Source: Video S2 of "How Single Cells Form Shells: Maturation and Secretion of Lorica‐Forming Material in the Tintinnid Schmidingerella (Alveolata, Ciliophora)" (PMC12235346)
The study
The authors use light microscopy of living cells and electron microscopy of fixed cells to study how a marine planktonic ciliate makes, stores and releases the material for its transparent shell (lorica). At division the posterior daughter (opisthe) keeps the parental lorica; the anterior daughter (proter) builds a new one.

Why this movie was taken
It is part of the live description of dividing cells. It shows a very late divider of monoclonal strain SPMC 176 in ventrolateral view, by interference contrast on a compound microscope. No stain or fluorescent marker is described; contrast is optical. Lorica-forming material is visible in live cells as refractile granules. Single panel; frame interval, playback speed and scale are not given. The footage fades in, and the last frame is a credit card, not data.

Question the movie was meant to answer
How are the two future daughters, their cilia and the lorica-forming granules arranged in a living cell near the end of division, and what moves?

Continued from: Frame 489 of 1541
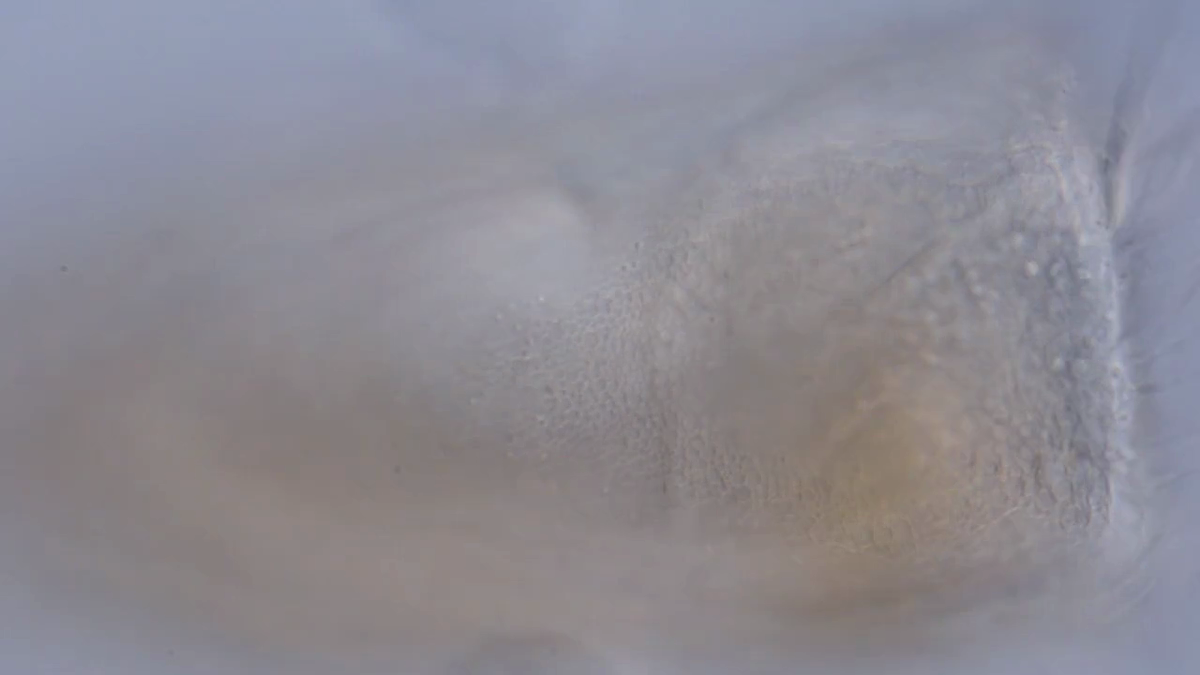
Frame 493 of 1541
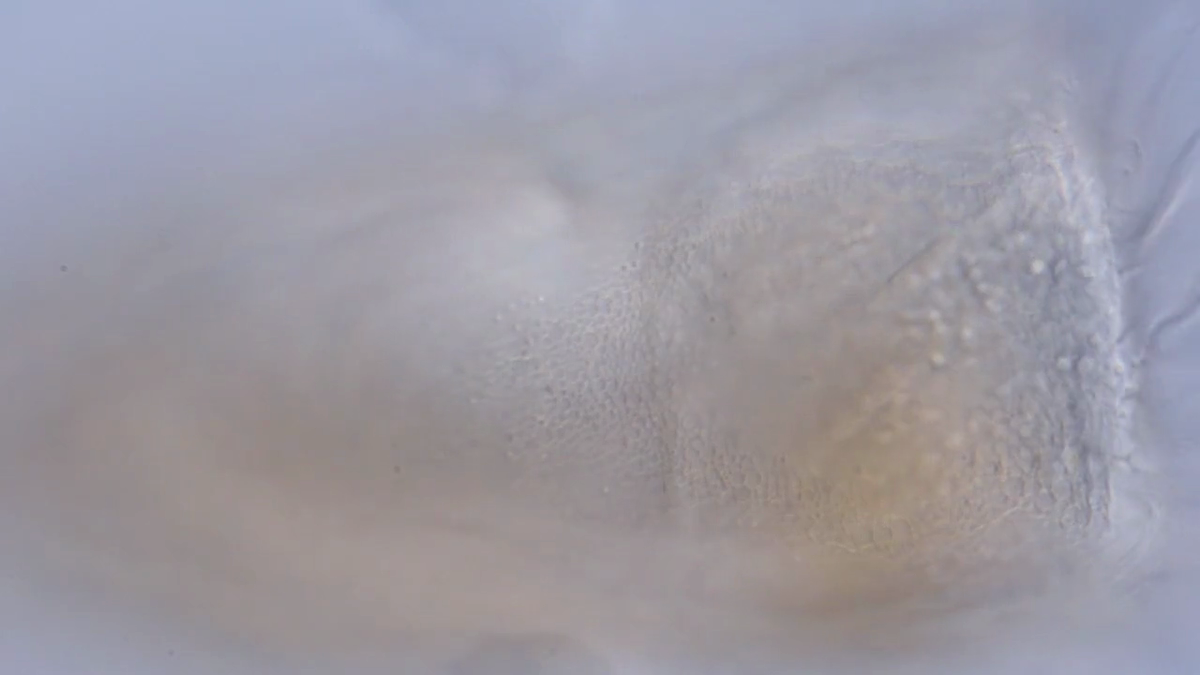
The proter's oral cilia keep beating strongly, and its body moves with them. At one side of the opening, the tapered bundle that stood close along the rim has swung outward into a long, slanting bundle. Nearer the middle, where only short strands were visible, a second curved bundle with a bent base now extends past the rim. The mesh over the opisthe's front does not move at all, so the membranelles themselves have moved.

The proter's refractile granules shift together toward the opening by about a third of a granule's width. Those near the opening move several times farther than those near the furrow, while the wall mesh stays fixed and sharp, so this is a slight forward stretch of the cell body rather than focus or transport of individual granules. A body held at its rear and pulled at its front by beating membranelles would behave this way, though contraction is also possible. It is too small to call departure. More granules stand out beside the pigmented region, probably because the image is brighter and focus slightly different. None is seen discharging, so the store remains inside the cell.

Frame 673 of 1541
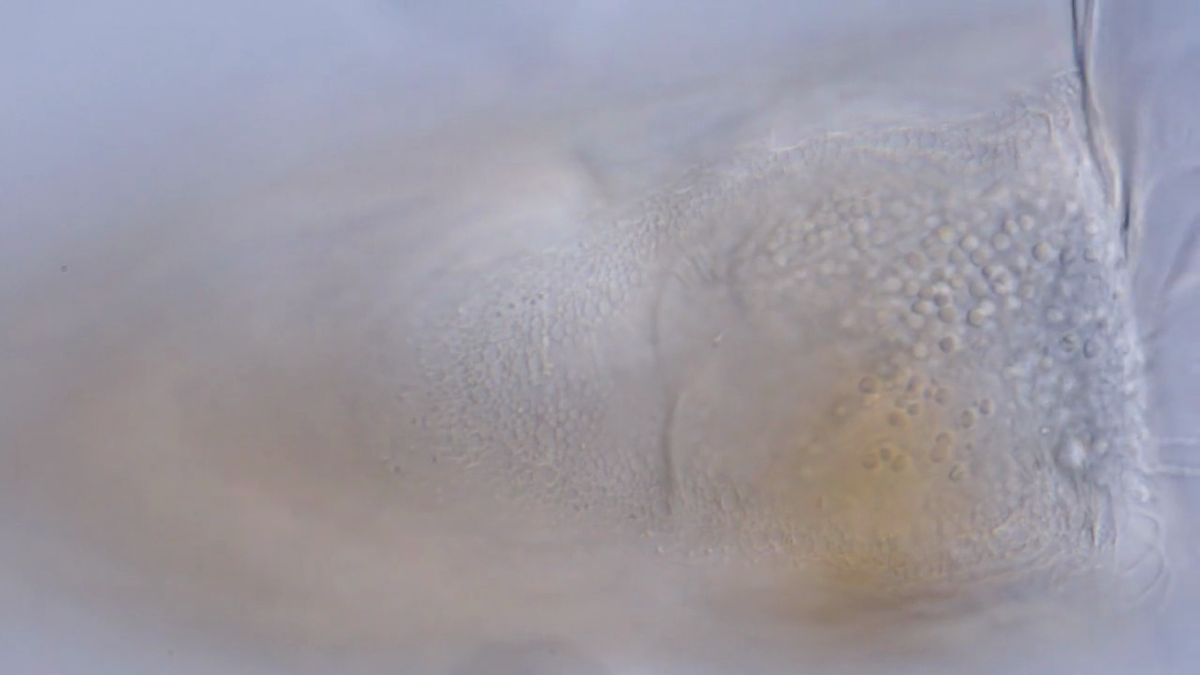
The proter jerks back and forth inside the fixed lorica. Its granules, globules and pigmented mass shift together along the shell by up to most of a coarse granule's width within a few frames, then return, while the wall mesh over the opisthe does not move. The end near the opening travels about twice as far as the end near the furrow, so the body stretches and shortens as if held at its rear. Tugging by its beating membranelles or contraction could drive this; there is no net advance toward the opening.

As the focal plane sinks through the shell into the cell cortex, smooth, rounded granules resolve from near the rim back along the flank, and smaller groups overlie the pigmented region. Neighbouring granules largely keep their arrangement despite the jerks. If they hold lorica-forming material, the proter is keeping it docked or tethered near its surface rather than streaming it toward the opening, and no discharge is visible.

The fine stippling shifts posteriorly over the opisthe as focus deepens, as expected for a tapering wall. Its polygons stay fixed while the granules move, so it belongs to the shell. Part of the boundary between daughters sharpens into a curved line, probably the cleavage furrow, but a remaining bridge could lie at another depth. The proter's membranelles keep changing posture, now forming a thick bundle at one side of the rim.

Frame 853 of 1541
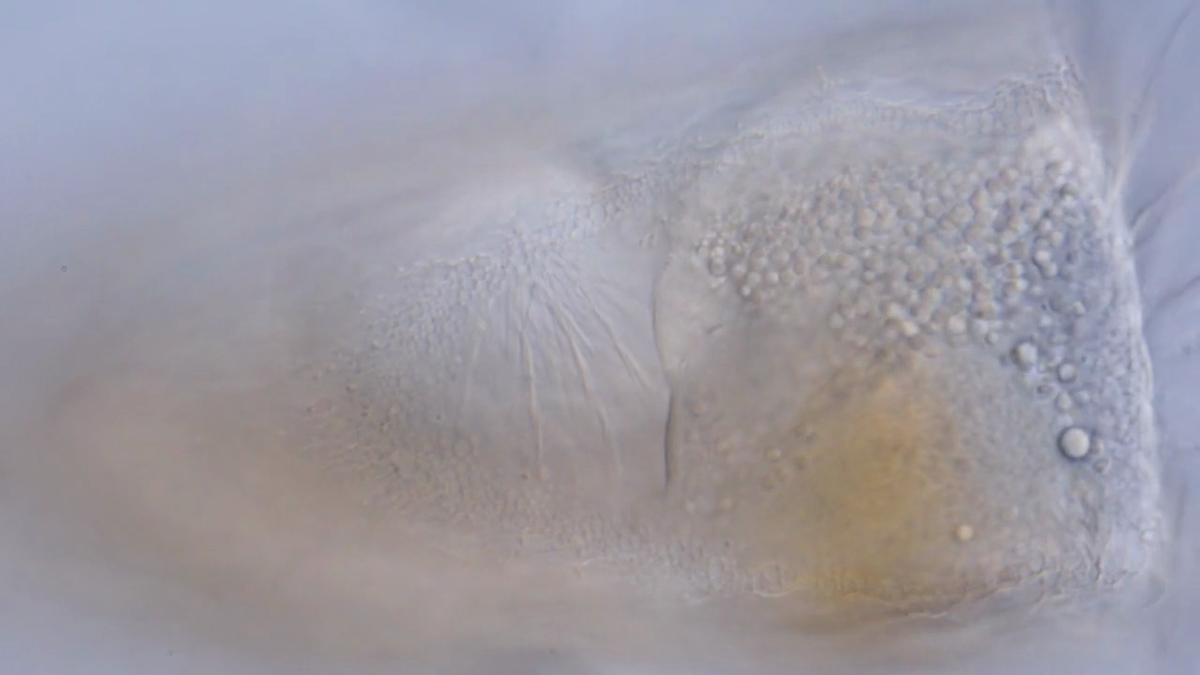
The proter's granule store proves to be several layers deep along one flank but only a thin coat over the pigmented mass. As the focal plane sinks further, the scattered granules over that mass blur out gradually, without bursting or streaming away. Along the flank, a dense band still resolves from near the rim almost back to the furrow. A large cluster beneath the proter's lateral ciliary field is known from stained very late dividers (PMC11853588). If these are lorica-forming granules, much of the reserve lies beneath the outermost layer and could reach the membrane only after that layer is discharged or moves aside. The larger, sharp-edged globule near the rim comes into focus without travelling within the cell; its size suggests a different inclusion, perhaps lipid.

The opisthe's membranelles emerge beneath the stippling as long plates fanning across its clear area, the order expected if the stippling is wall. Their beating cannot be separated from focus here, whereas the proter's bundle at the rim repeatedly gathers and splays. The proter goes on rocking against the fixed shell, granules and pigmented mass together. The furrow line sharpens, but the daughters have not moved apart.

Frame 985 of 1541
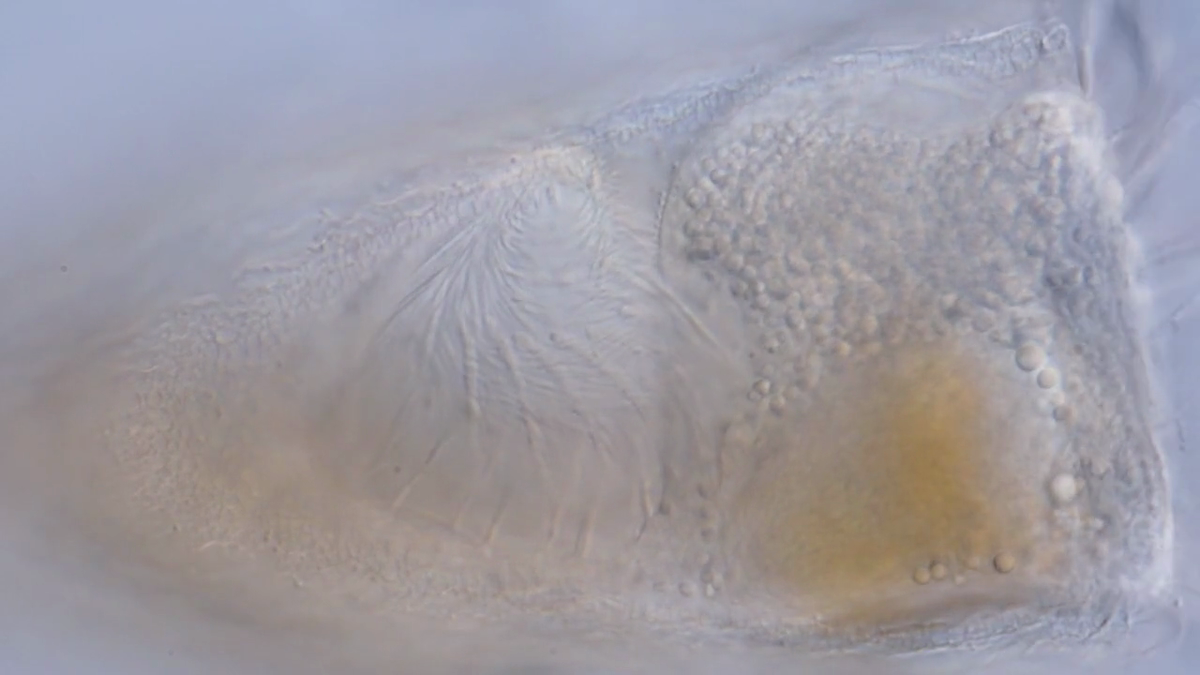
The opisthe's new oral apparatus occupies real space between the daughters. As the focal plane sinks deeper, its long membranelles are seen to rise from the opisthe's surface and converge on a whorl around a small clear centre near the lorica wall, so they arch over the peristomial field as a roof. Some cross where the sharp boundary line lay, reaching into a notch beside the proter's granule-packed flank. That line was therefore probably only one level of a curved cell surface, not the whole furrow. In stained very late dividers too, the proter's ventral side overhangs part of the opisthe's oral ring (PMC11853588). The plates' arrangement changes, but focus and beating both contribute.

The proter's granules form a thick mass whose rounded edge stands clear of the wall, so at this level its flank is not pressed against the shell. A row of much finer beads lines the free cell surface there, perhaps its short somatic cilia seen end-on or very small granules. Coarse granules still do not appear in the opisthe.

The large globules form a chain beside the pigmented mass. The one I followed earlier blurs away as another brightens farther along, so these are different globules at different depths. The proter still rocks slightly against the fixed wall, but no discharge or departure is visible.

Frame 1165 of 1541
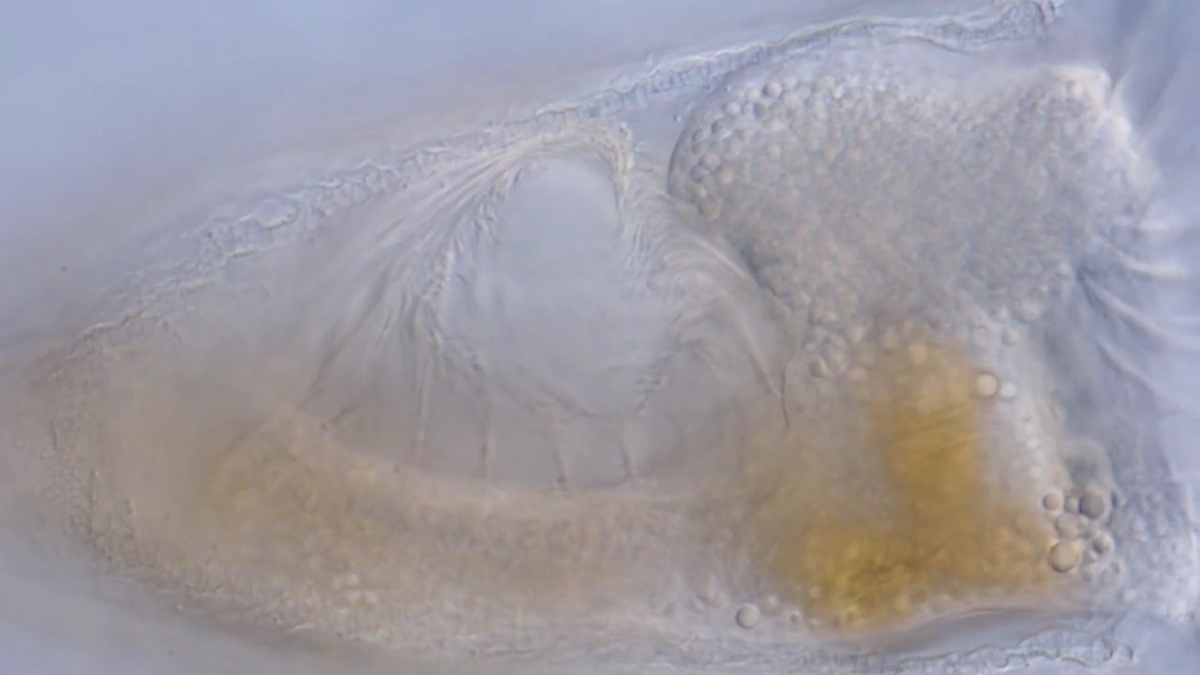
The opisthe's membranelles roof over its oral surface. Near mid-depth, as the lorica wall sharpens into section, their evenly spaced lower ends stay anchored along the opisthe's pale rim while their long shafts lean inward around a broad clear space. That space has no cytoplasmic texture and is probably water held over the peristomial field; the small clear centre of the last view was a shallower level of it. The long plates change from a radiating fan to concentric arcs and back to a fan while their bases hold position, so the new cilia are beating, with focus contributing to the difference. In fixed Schmidingerella, membranelles are likewise found bent toward the peristomial field, as opposed to outward for swimming and feeding (PMC7384128).

The proter's granules stop at a boundary behind its own oral area. As focus sinks, that boundary appears as a recess from which long, curved membranelles sweep outward. The granule store is therefore probably excluded from the peristomial field and packed along the flank; the apparent retreat from the rim is not discharge.

Large globules cluster between the proter's pigmented mass and its oral end. A few rounded grains appear toward the opisthe's posterior, but they are too sparse to identify as lorica-forming material. The proter has not left.

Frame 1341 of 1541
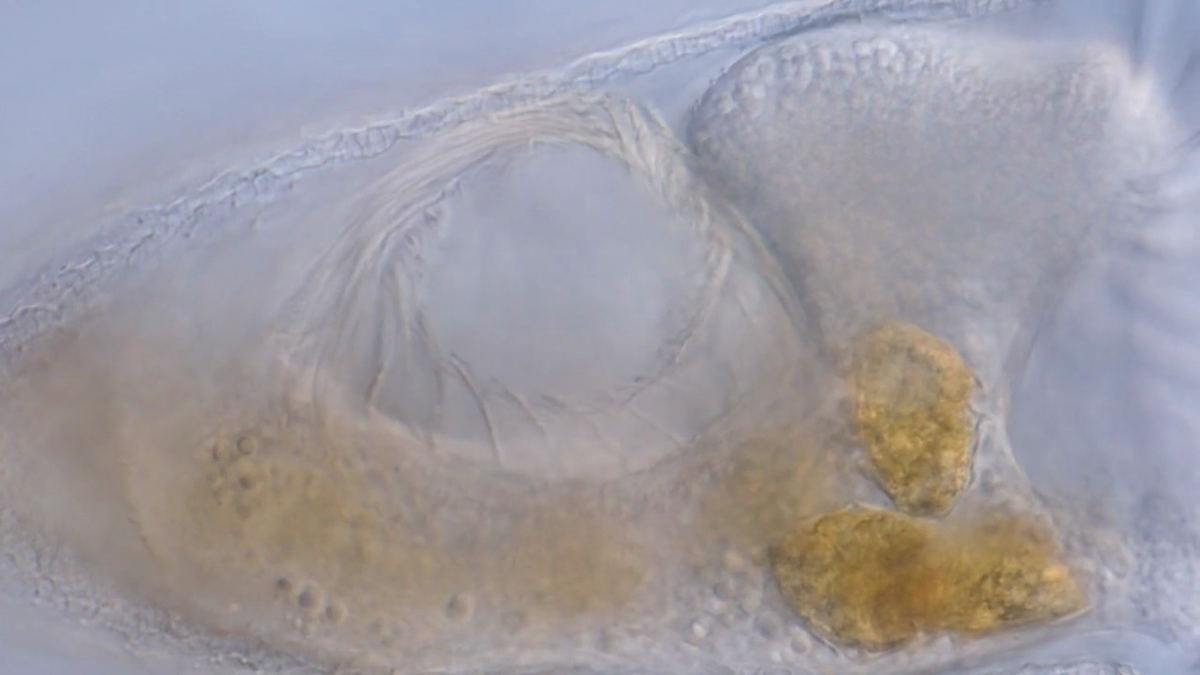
The proter carries at least two separate food bodies beside its granule store, rather than the single pigmented mass I described earlier. As focus deepens, one rounded and one elongate body gain sharp outlines and mottled contents, probably algal prey being digested in food vacuoles. Only a thin strip of cytoplasm separates the rounded one from the proter's concave peristomial surface. Globules and granules in that strip sharpen and fade in turn, with no sign of discharge.

The proter's granules now resolve mainly as a row along its outer margin, while the interior is only finely mottled. The reserve may therefore be more cortical at this depth than along the flank seen earlier, although overlying granules could cause this blur.

The opisthe's membranelles encircle its clear space, their plates still changing curvature. On the side opposite the cleft, no boundary separates its pale cytoplasm from the proter's. The proter's elongate food body, the pale strip and the opisthe's own contents make small shifts together, while the proter's granule-lined flank moves independently. Shared movement across this strip suggests a remaining bridge, as expected from the dorsal cytoplasmic bond of stained very late dividers (PMC11853588), though cells packed against each other could also push one another.

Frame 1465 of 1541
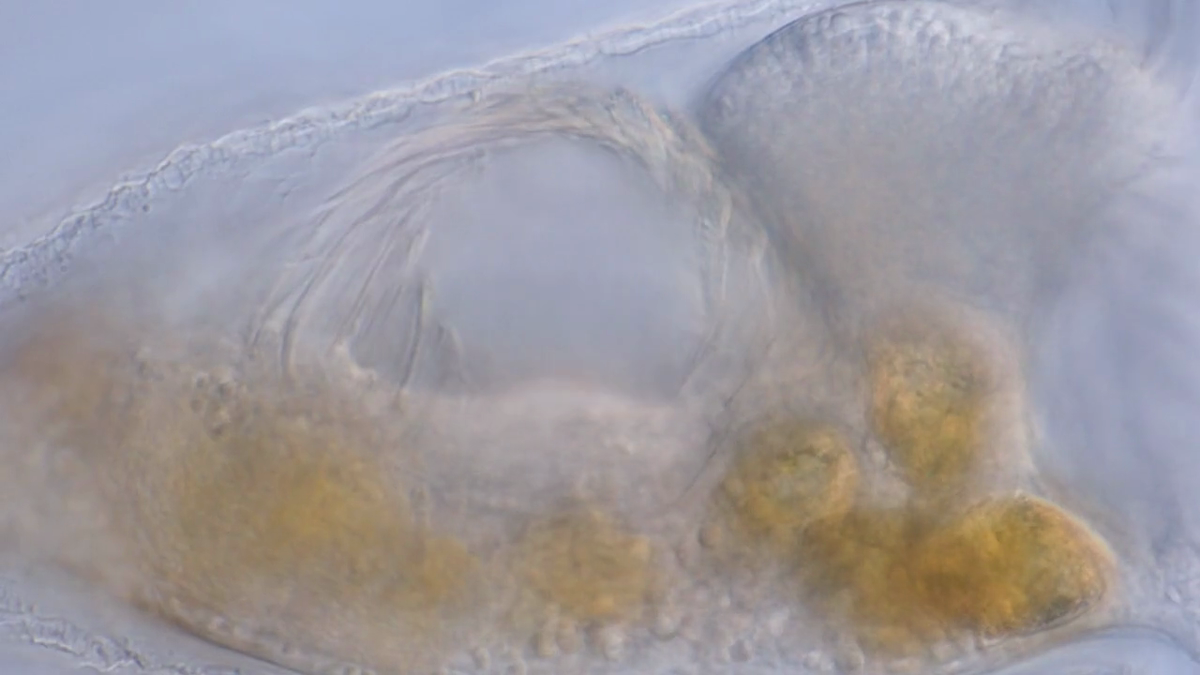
The opisthe's oral surface now pumps. The pale floor under its arched membranelles, probably its vaulted peristomial field, swells into the clear space and drops again about five times, roughly every 15 to 30 frames and most strongly beside the proter, while the lorica wall and membranelle bases hold position. Pumping of the peristomial area is known in living tintinnids and is attributed to beating of the endoral membrane, a row of cilia whose long shafts lie across the field (PMC7384128). Either the floor itself or that sheet of cilia could form the moving edge here. The membranelles also fold into the clear space and sweep outward again. No food is seen entering.

The proter's food store includes more bodies than I could separate last time. A third rounded body sharpens beside the first, and the elongate one now looks like at least two overlapping bodies, probably separate food vacuoles at different depths. The opisthe holds similar masses, so both daughters appear provisioned with prey.

The third body lies where pale cytoplasm continues between the daughters without a visible boundary, so its owner is unclear. Rounded granules line the shell side there and extend beneath the opisthe. They shift with the opisthe's contents rather than with the proter's granule-lined flank, so they need not belong to that store; their identity is unknown. No discharge or departure is visible.

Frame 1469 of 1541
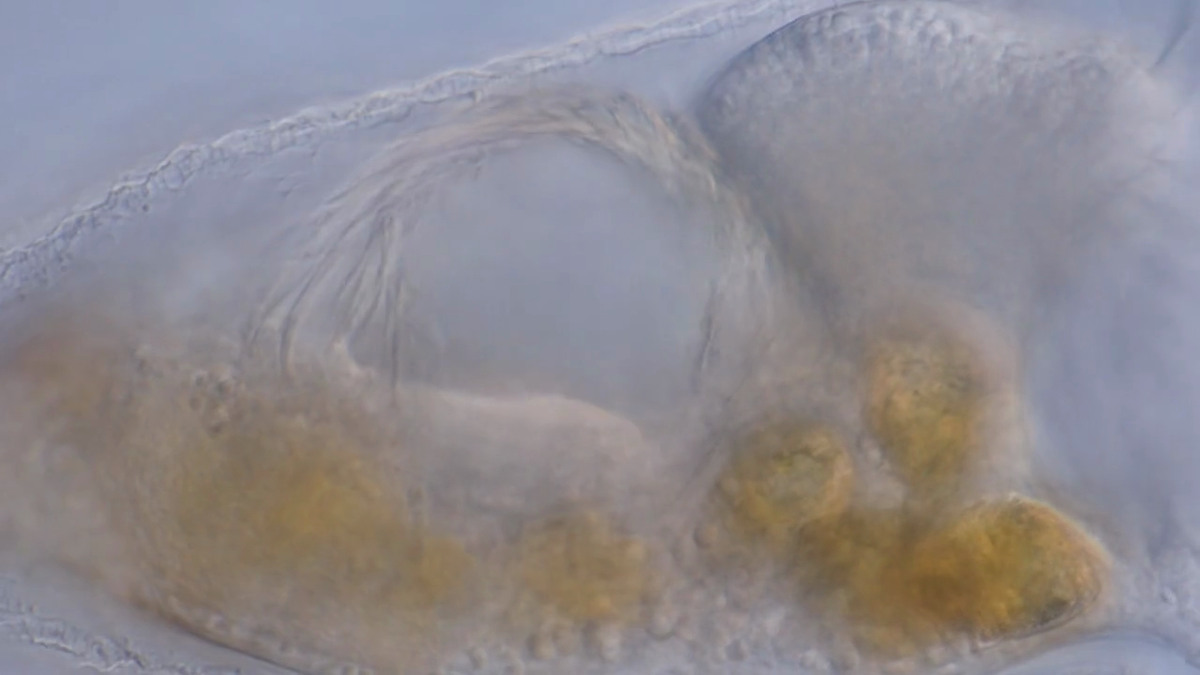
The opisthe's oral surface goes through another pumping stroke within a couple of frames. The floor of its clear space rises from a soft-edged hump into a smooth, rounded bulge with a crisper outline, while the part nearest the proter drops and the clear space deepens there. The lorica wall and food vacuoles stay about as sharp, so focus alone is an unlikely cause, and the stroke repeats the swellings seen just before. Beating endoral cilia could drive it, either by moving the floor or by sweeping across it as a sheet; contractile fibres beneath the floor are another possibility. No food is seen entering.

The opisthe's plates on the posterior side straighten and swing outward as the wreath keeps beating, so the clear space widens there. The proter's food vacuoles shift slightly toward the opisthe, together with a smaller shift of the opisthe's own contents, too little to call directed movement. The proter's marginal granules keep their places, and it shows no discharge or departure.

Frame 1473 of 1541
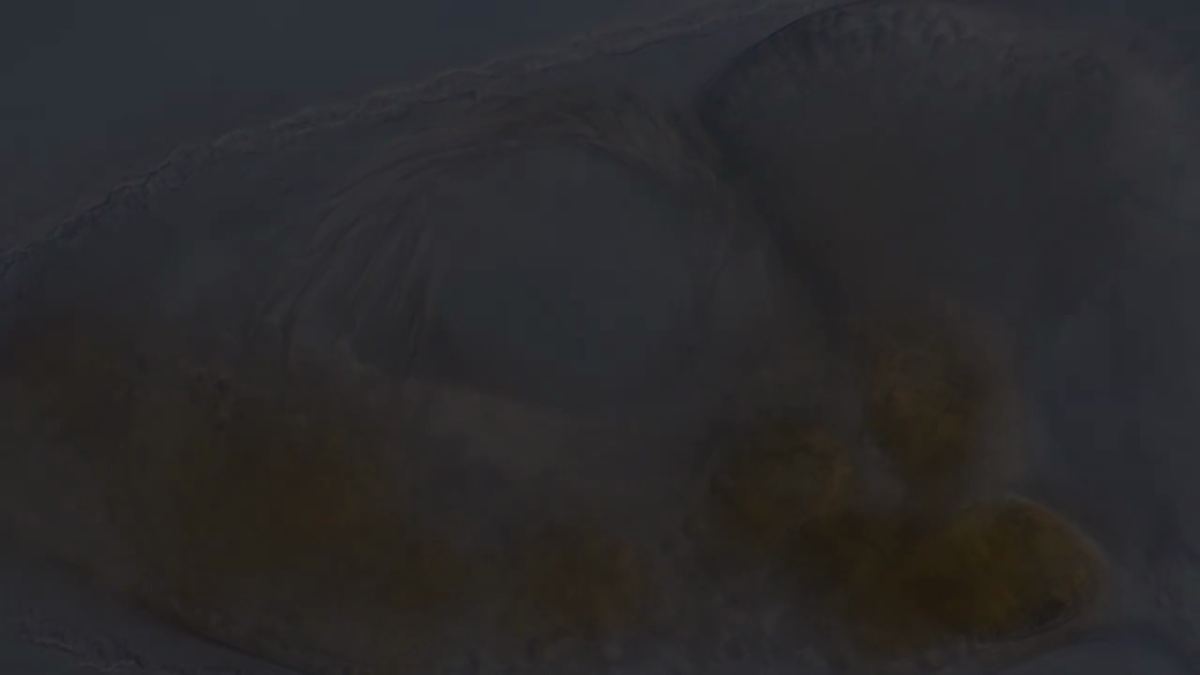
The opisthe's oral surface completes its stroke almost as soon as the bulge formed. The crisp far shoulder drops within a few frames, leaving a softer floor that slopes down toward the proter. The outline is already changing before the image becomes very dark, so the video fade alone does not explain its loss. A quick rise and fall is what the repeated pumping leads us to expect, and it fits a ciliary drive better than a lasting change in cell shape, though whether the edge is the peristomial floor or a sheet of endoral cilia stays open.

The opisthe's plates on the posterior side also swing inward over the clear space, while the lorica wall and the bases farther out hold position, so its wreath is still beating.

The proter's food vacuoles and granule-lined margin stay nearly in place as the shot fades out. The daughters therefore remain together in one lorica, with no secretion or departure seen and any remaining bridge still unresolved.

